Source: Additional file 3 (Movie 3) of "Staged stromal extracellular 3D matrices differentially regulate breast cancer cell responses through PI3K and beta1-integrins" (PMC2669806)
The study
The authors let mouse fibroblasts lay down three-dimensional extracellular matrices, remove the fibroblasts, and re-plate human breast epithelial cell lines in the matrices to test how matrix type affects growth, shape and movement. "Control" (early) matrix comes from NIH-3T3 fibroblasts; "tumor-associated" (late) matrix comes from fibroblasts isolated from mouse squamous cell carcinomas.

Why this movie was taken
It is one of three matching montages, one per cell line, comparing the same substrates. This one shows MDA-MB-231, a tumorigenic, invasive human breast cancer line, with no inhibitor named. Cells were seeded as single cells and cultured overnight before filming. Images are greyscale transmitted-light (phase contrast), without fluorescent markers. Layout: top left, control 3D matrix (3D Ctrl); top right, tumor-associated 3D matrix (3D TA); bottom left, ordinary flat culture (2D Ctrl); bottom right, only the cell-line label and scale bar. One image every 10 min for 6 h (37 frames). Scale bar 100 µm.

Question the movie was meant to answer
How do the shape and movement of these cells compare across the three substrates?

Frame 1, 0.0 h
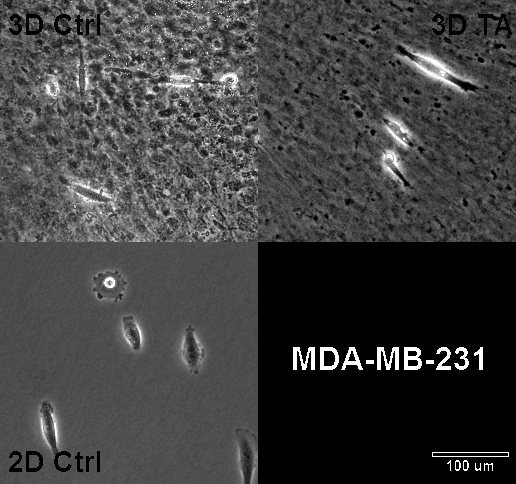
MDA-MB-231 cells are mesenchymal-like breast cancer cells with few stable cell-cell junctions, so each one largely migrates alone. From other work, such a cell moves by extending its front through actin polymerisation, gripping substrate proteins through integrins, and retracting its rear by actomyosin contraction. The three substrates vary what it can grip: a rigid flat surface, or cell-free fibroblast matrices, typically rich in fibronectin and collagen, whose fibres may also guide it.

After overnight culture the cells have attached and many are already polarised, but their shape differs with substrate. In tumor-associated matrix, three cells lie along the same broad diagonal, each within roughly 20° of the faint matrix striations, which suggests contact guidance by aligned fibres, though not a strict one. The longest spans roughly 115 µm, with a thick, phase-bright body and narrow processes at both ends; the lowest has a rounded body and one process. In control matrix, whose texture is mottled with no obvious common direction, slender spindle cells point in different directions among a few rounded ones. On the flat surface cells are mostly shorter and broader, and one is spread radially with small protrusions all round, so it has no evident front.

One frame cannot show speed or direction; the film will test whether alignment becomes directed travel.

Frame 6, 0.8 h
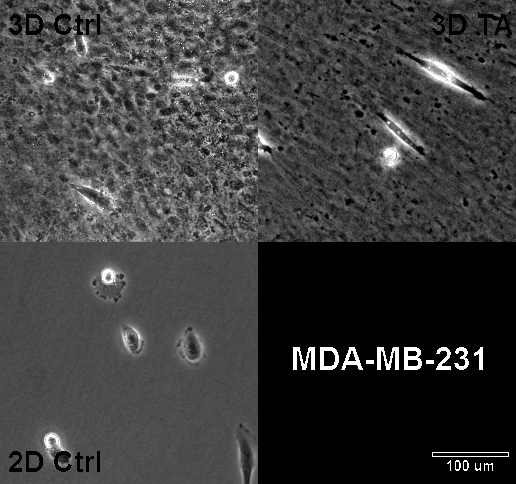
Over 50 minutes the cells reshape on every substrate, but net travel differs. In tumor-associated matrix, polarity stays locked to the striations: the longest cell advances its lower tip about 20 µm along its axis while its upper tip barely moves, and the middle cell lengthens from roughly 60 to 85 µm. This fits adhesions assembling along aligned fibres. Alignment does not guarantee travel, however: the lowest cell pulls in its process within about 10 minutes and stays round, through detachment or possibly mitotic rounding, though no division is visible.

In control matrix, one spindle collapses within 10 minutes, then re-extends along much the same diagonal, so its matrix may also retain a directional cue. Another brings its rear forward about 50 µm, so control matrix also permits rapid movement.

On the flat surface, the radial cell's body shifts to one margin, perhaps early polarisation. The lower cell abruptly retracts its rear, probably by actomyosin contraction, while its neighbours reshape with little displacement.

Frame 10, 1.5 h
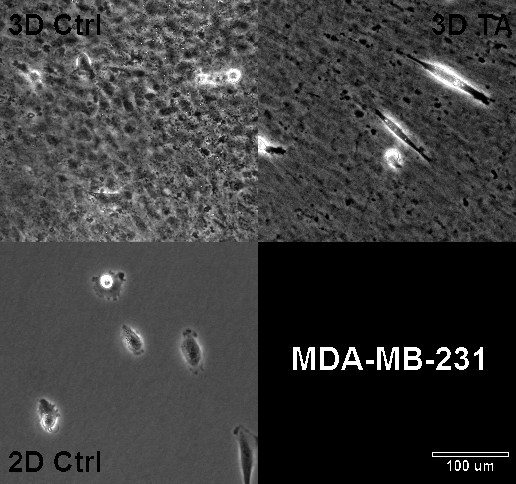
In tumor-associated matrix, the aligned cells now travel in stages along the striations. The longest cell moves its body about 15 µm toward the lower tip it extended earlier, while its upper tip stays fixed and that process thins, so the nucleus and bulk cytoplasm are probably being drawn forward before rear adhesions release. The middle cell, lengthening to about 100 µm, extends mainly its lower end. The round cell has not clearly re-extended.

In control matrix, direction is short-lived. The cell that had brought its rear forward turns round within about 20 minutes of 1.0 h, moves back some 25 µm and broadens into a three-cornered shape. Another pulls in its rear and moves about 35 µm to lie beside a rounded neighbour. The lower spindle brings in its tail, shortens and turns off its former diagonal, weakening the idea of a persistent cue there.

Flat culture supports travel too: the lower-left cell forms a broad protrusion opposite its earlier extension and moves roughly 30 µm, suggesting repolarisation. The radial cell's body returns toward its centre, so its earlier shift was not stable polarisation. Guidance of direction currently separates the substrates better than speed.

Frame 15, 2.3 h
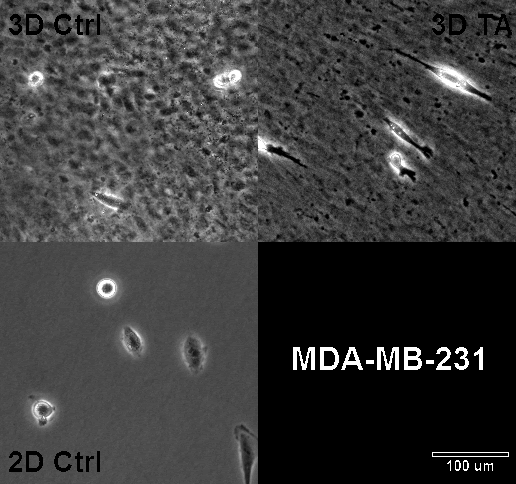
In tumor-associated matrix, new protrusions again follow the striations: the cell at the field edge sends a process about 35 µm further along them, and the rounded cell puts out a thick process roughly in line. Because it re-extends without dividing, its earlier rounding was probably temporary de-adhesion. The middle cell draws in its upper end by about 17 µm and shortens to roughly 80 µm while its lower tip broadens, consistent with rear release behind a gripping front. The longest cell instead lengthens its upper process with its lower tip fixed, so my expected rear release has not occurred; it stretches rather than travels.

In control matrix, one cell rounds up, another shifts about 30 µm and becomes hard to resolve, perhaps flattening or entering the matrix, and the lower spindle realigns diagonally, so I dismissed a local cue too soon.

On the flat surface, the radial cell withdraws its margin within about 20 minutes and stays a smooth sphere, perhaps mitotic rounding or detachment; the lower-left cell rounds too.

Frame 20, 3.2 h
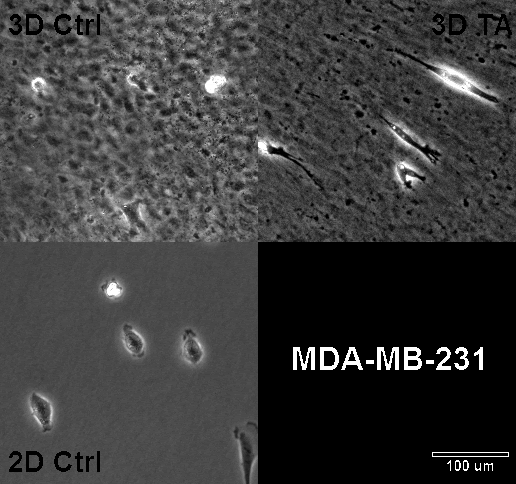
On the flat surface, the radial cell now appears to divide, so its rounding was probably mitotic rather than detachment: the sphere pinches into two lobes between 2.7 and 2.8 h, as expected of actomyosin-ring cytokinesis. The pair swings, then clusters with small protrusions; separation of the daughters is not yet clear. The lower-left cell instead respreads within 10–20 minutes, so its rounding was temporary. The right-hand neighbour switches protrusions from end to end without travelling far.

In control matrix, the lower spindle retracts its rear, becomes polygonal and moves roughly 35–40 µm onto a steeper axis, again arguing against a lasting cue. The hard-to-resolve upper cell reappears, elongates sideways, then contracts into a compact body about 35–40 µm along. The two upper-right cells, touching since about 1.8 h, draw into one compact, two-lobed mass.

In tumor-associated matrix, the edge cell's process gains another 35 µm, bending more steeply. The lowest cell's process splits into two prongs on either side of the striation axis, so guidance does not hold every protrusion to one line. The middle cell relengthens to roughly 95 µm as its lower tip splays into fingers, probably probing several fibres. The longest cell's lower tip advances only about 10 µm with its upper tip anchored: strong polarity, but slow net travel.

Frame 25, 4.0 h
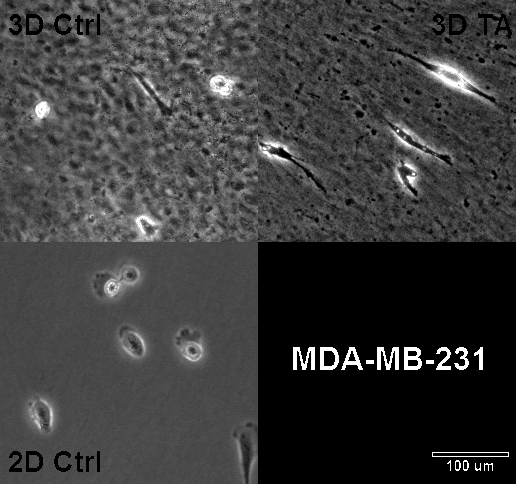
On the flat surface, the dividing cell now yields two distinct daughters, confirming mitosis. They move to about 30 µm apart, centre to centre, joined by a thin strand, probably the intercellular bridge awaiting abscission. One spreads a broad lamella within about 20 minutes of 3.2 h; the other flattens later. The right-hand neighbour repeatedly extends and withdraws a ruffled margin while its body stays put, suggesting weak protrusion adhesion.

In control matrix, cells use contrasting shapes to move. The compact upper cell re-extends into a spindle over 70 µm long, its lower tip advancing about 35–40 µm, while the left cell travels a similar distance as a compact body, first behind a short blunt protrusion and then rounded. The lower cell shortens and shifts about 25 µm.

In tumor-associated matrix, the middle cell resolves its fingers into one tip, which advances about 20 µm along the striations as its rear follows partway. The edge cell's body moves into its established process, and the lowest cell lengthens one prong of its fork while the other shortens. The longest cell keeps both tips in place, but its body, which had crept toward the lower tip until about 3.2 h, now slides back nearly 10 µm. Bulk transport can therefore reverse before either end lets go.

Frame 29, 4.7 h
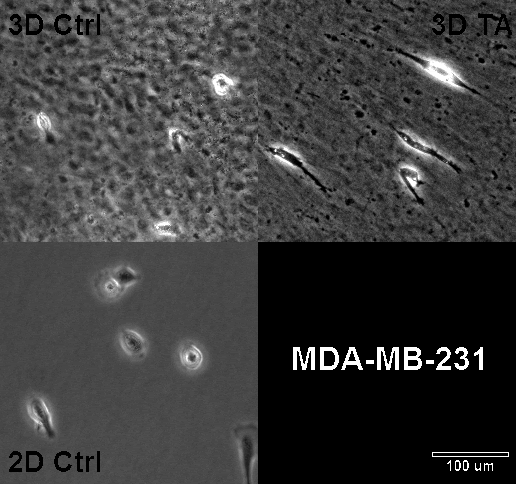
In tumor-associated matrix, guidance fixes the axis but not the direction of travel. The longest cell's retreat quickens: its lower tip pulls in by about 20 µm, nearly all within 10 minutes at 4.2–4.3 h, and its body moves back roughly another 15 µm toward the anchored upper end. Rear and front have probably exchanged roles along the same fibres, with release of the lower adhesions following the body's turn rather than starting it. The middle cell brings both ends about 15–20 µm forward, true net travel, while the edge cell's body follows its nearly stationary tip.

In control matrix, the upper spindle retracts its long rear within 10 minutes into a compact body near its former leading tip. It then fans out several short prongs and moves about 45 µm in 30 minutes, fast but with reduced polarity. The left cell extends a process some 25 µm long before its body follows by about 15 µm, so it too can crawl by leading with a protrusion.

On the flat surface, the right-hand cell switches its protrusion to the opposite side, then withdraws it. The daughters draw together again until they abut; their bridge is no longer resolved, so abscission remains uncertain.

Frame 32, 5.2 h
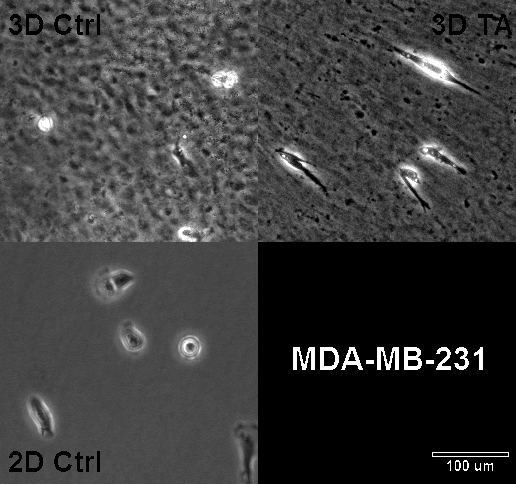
In tumor-associated matrix, the middle cell completes a crawling cycle. Its rear creeps forward at first, then snaps about 30 µm along the striations within the last 10 minutes, shortening the cell from roughly 100 to 65 µm while its front gains only about 7 µm. This fits stored tension pulling free the rear adhesions. The longest cell shifts its body another 10 µm or so toward its upper end with both tips fixed, supporting reversal along the same axis. The edge cell's rear follows its anchored front, while a thin second process opens beside the first.

In control matrix, the central cell gathers its prongs into a spindle about 50 µm long, restoring polarity. The left cell contracts onto its process: its body jumps about 20 µm within 10 minutes as it rounds, then slips most of the way back by 5.2 h, so its new grip probably failed. The lowest moves roughly 30 µm. The upper-right mass shows two lobes because it is two cells that came together earlier; they stay in contact instead of crawling on.

On the flat surface, the right-hand cell's brief ruffle fails and it rounds smoothly, perhaps detaching or entering mitosis. The daughters remain in contact, and neighbours reshape without much displacement.

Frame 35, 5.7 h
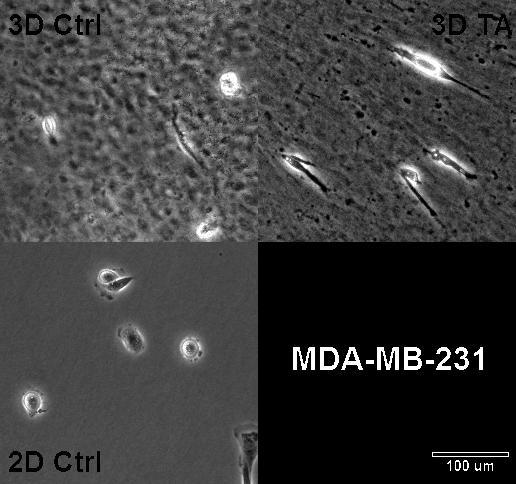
In tumor-associated matrix, the middle cell starts another crawling cycle after its rear release: its front gains about 15 µm along the striations while its rear barely moves, restretching it to roughly 80 µm. The lowest cell resolves a forked tip into one process that gains 10–15 µm, but its body stays put. The longest cell also regrows its lower end by about 15 µm even as its body moves some 13 µm further up, so opposed ends are probably pulling against each other and its reversal is incomplete.

In control matrix, the central cell shoots an upper process about 35 µm within the last 10 minutes, reaching roughly 90 µm long. This end lies opposite its recent direction of travel, so the cell is probably switching its front; the control matrix thus also supports strong elongation. The left cell re-extends a short process after its failed advance. The upper-right pair draws back into one compact outline, still in contact. The lowest travels nearly 30 µm while compact.

On the flat surface, the lower-left cell retracts into a rounded shape within 20 minutes, shifting about 20 µm. One daughter rounds beside its sister; the right-hand cell stays round, undivided.

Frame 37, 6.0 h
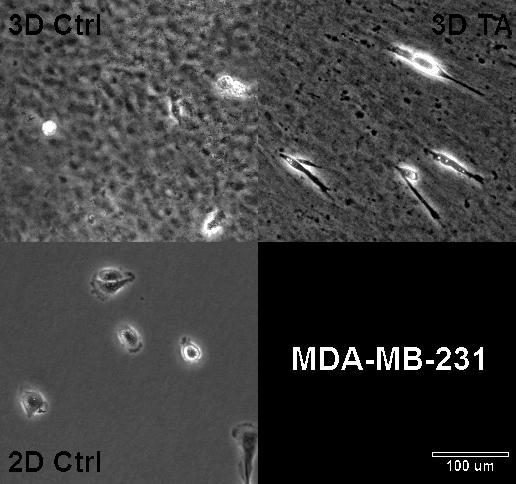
In control matrix, the central cell reverses through a fast crawling cycle: its new upper tip holds while its lower end, formerly the leading one, snaps up roughly 50 µm within 10 minutes. Its body follows, about 40 µm in all, then spreads into a short polygon, so a gripped front probably let contraction strip the rear adhesions. The left cell repeats its earlier failed advance: its body lurches about 15 µm onto its process, then slips most of the way back as a sphere within 10 minutes, which favours poor grip over mitosis. The upper-right pair shows two lobes again and does not separate.

In tumor-associated matrix, the middle cell's front gains roughly 10 µm with its rear fixed, while the longest cell loses a similar length from its lower tip, favouring upward reversal again.

On the flat surface, the right-hand cell throws out a broad lamella and withdraws it within 10 minutes, so mitosis now looks unlikely. The lower-left cell and rounded daughter respread with little travel.

Over six hours, tumor-associated matrix sustains elongation along one axis, control matrix permits fast but erratic movement, and flat culture favours unproductive protrusion.

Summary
MDA-MB-231 cells move mostly singly, although two control-matrix cells meet at about 1.8 h and are not seen to separate. Known crawling mechanics (actin-driven protrusion, integrin grip, actomyosin retraction) fit what they do here, although no molecules are labelled. In tumor-associated matrix, most cells stay elongated roughly along the matrix striations, probably by contact guidance. The middle cell stretches, then releases its rear abruptly at about 5.2 h and begins again, ending roughly 85 µm from its start. The longest cell's body creeps about 35 µm toward its lower tip until 3.2 h, then backs up about 50 µm, ending some 15 µm the other way.

In control matrix, cells alternate between spindles, polygons and spheres. The lowest travels about 160 µm net, mostly compact after 3.8 h. The cell that ends centrally reverses twice, near 1.0 h and after 5.5 h; its lower end snaps up about 50 µm near 5.8 h.

On the flat surface, most cells protrude and withdraw with little travel. The initially radial cell rounds by 2.0 h, divides around 2.7–2.8 h, and has two distinct daughters by 4.0 h.

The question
The movie answers the question partly: clearly for shape, weakly for movement. Cells in tumor-associated matrix become long, narrow and similarly oriented; 0.0, 1.5, 4.0 and 6.0 h show this, although the lowest rounds temporarily and then forks. Control matrix also supports spindles (0.0, 4.0 h), but they collapse and turn. Flat-surface cells are shorter and broader.

Tumor-associated matrix orders the axis of movement, but the largest net displacement is in control matrix. Flat cells move least: two non-dividing cells end within about 10 µm of their starts, and the lower-left moves about 35–40 µm. Each substrate shows only a few cells in one field, so speeds cannot be ranked reliably. In other work, MDA-MB-231 cells on a different parallel-fibre fibroblast matrix averaged about 12 µm/h with fairly direct paths [PMC3141768]; the middle cell's net 14 µm/h is similar.

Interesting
1. The longest cell in tumor-associated matrix reverses without leaving its axis, and its body turns back by 3.5–4.0 h, before its lower tip lets go at 4.2–4.3 h. Fibres may set the axis while competing adhesions choose the front. A control-matrix cell also reverses, but it turns and changes shape as it does. I am confident of the reversal, not its cause. Imaging paxillin and myosin light chain, with fibres labelled, would test this.

2. The lowest cell there forks by 3.2 h, keeps one prong, and advances that tip nearly 20 µm more between 5.2 and 6.0 h, while its body hardly moves. Work on aligned fibres finds that protrusions are guided individually [PMC5662575], which could explain the fork. Strong rear adhesion, grip by the other prong, or a nucleus resisting transport could explain the lag. The lag is clear; the cause is a guess. A nuclear marker, with laser release of the rear or lamin A/C depletion, would distinguish them.

3. On the flat surface, a thin strand joins the daughters at 3.8–4.2 h, and they still touch at 6.0 h, over three hours after furrowing. Either abscission is delayed or separated sisters adhere. I am confident of division and contact, but not of a persisting bridge. Labelled tubulin and CEP55, with photobleaching of cytoplasmic GFP in one daughter, would show whether they remain connected.

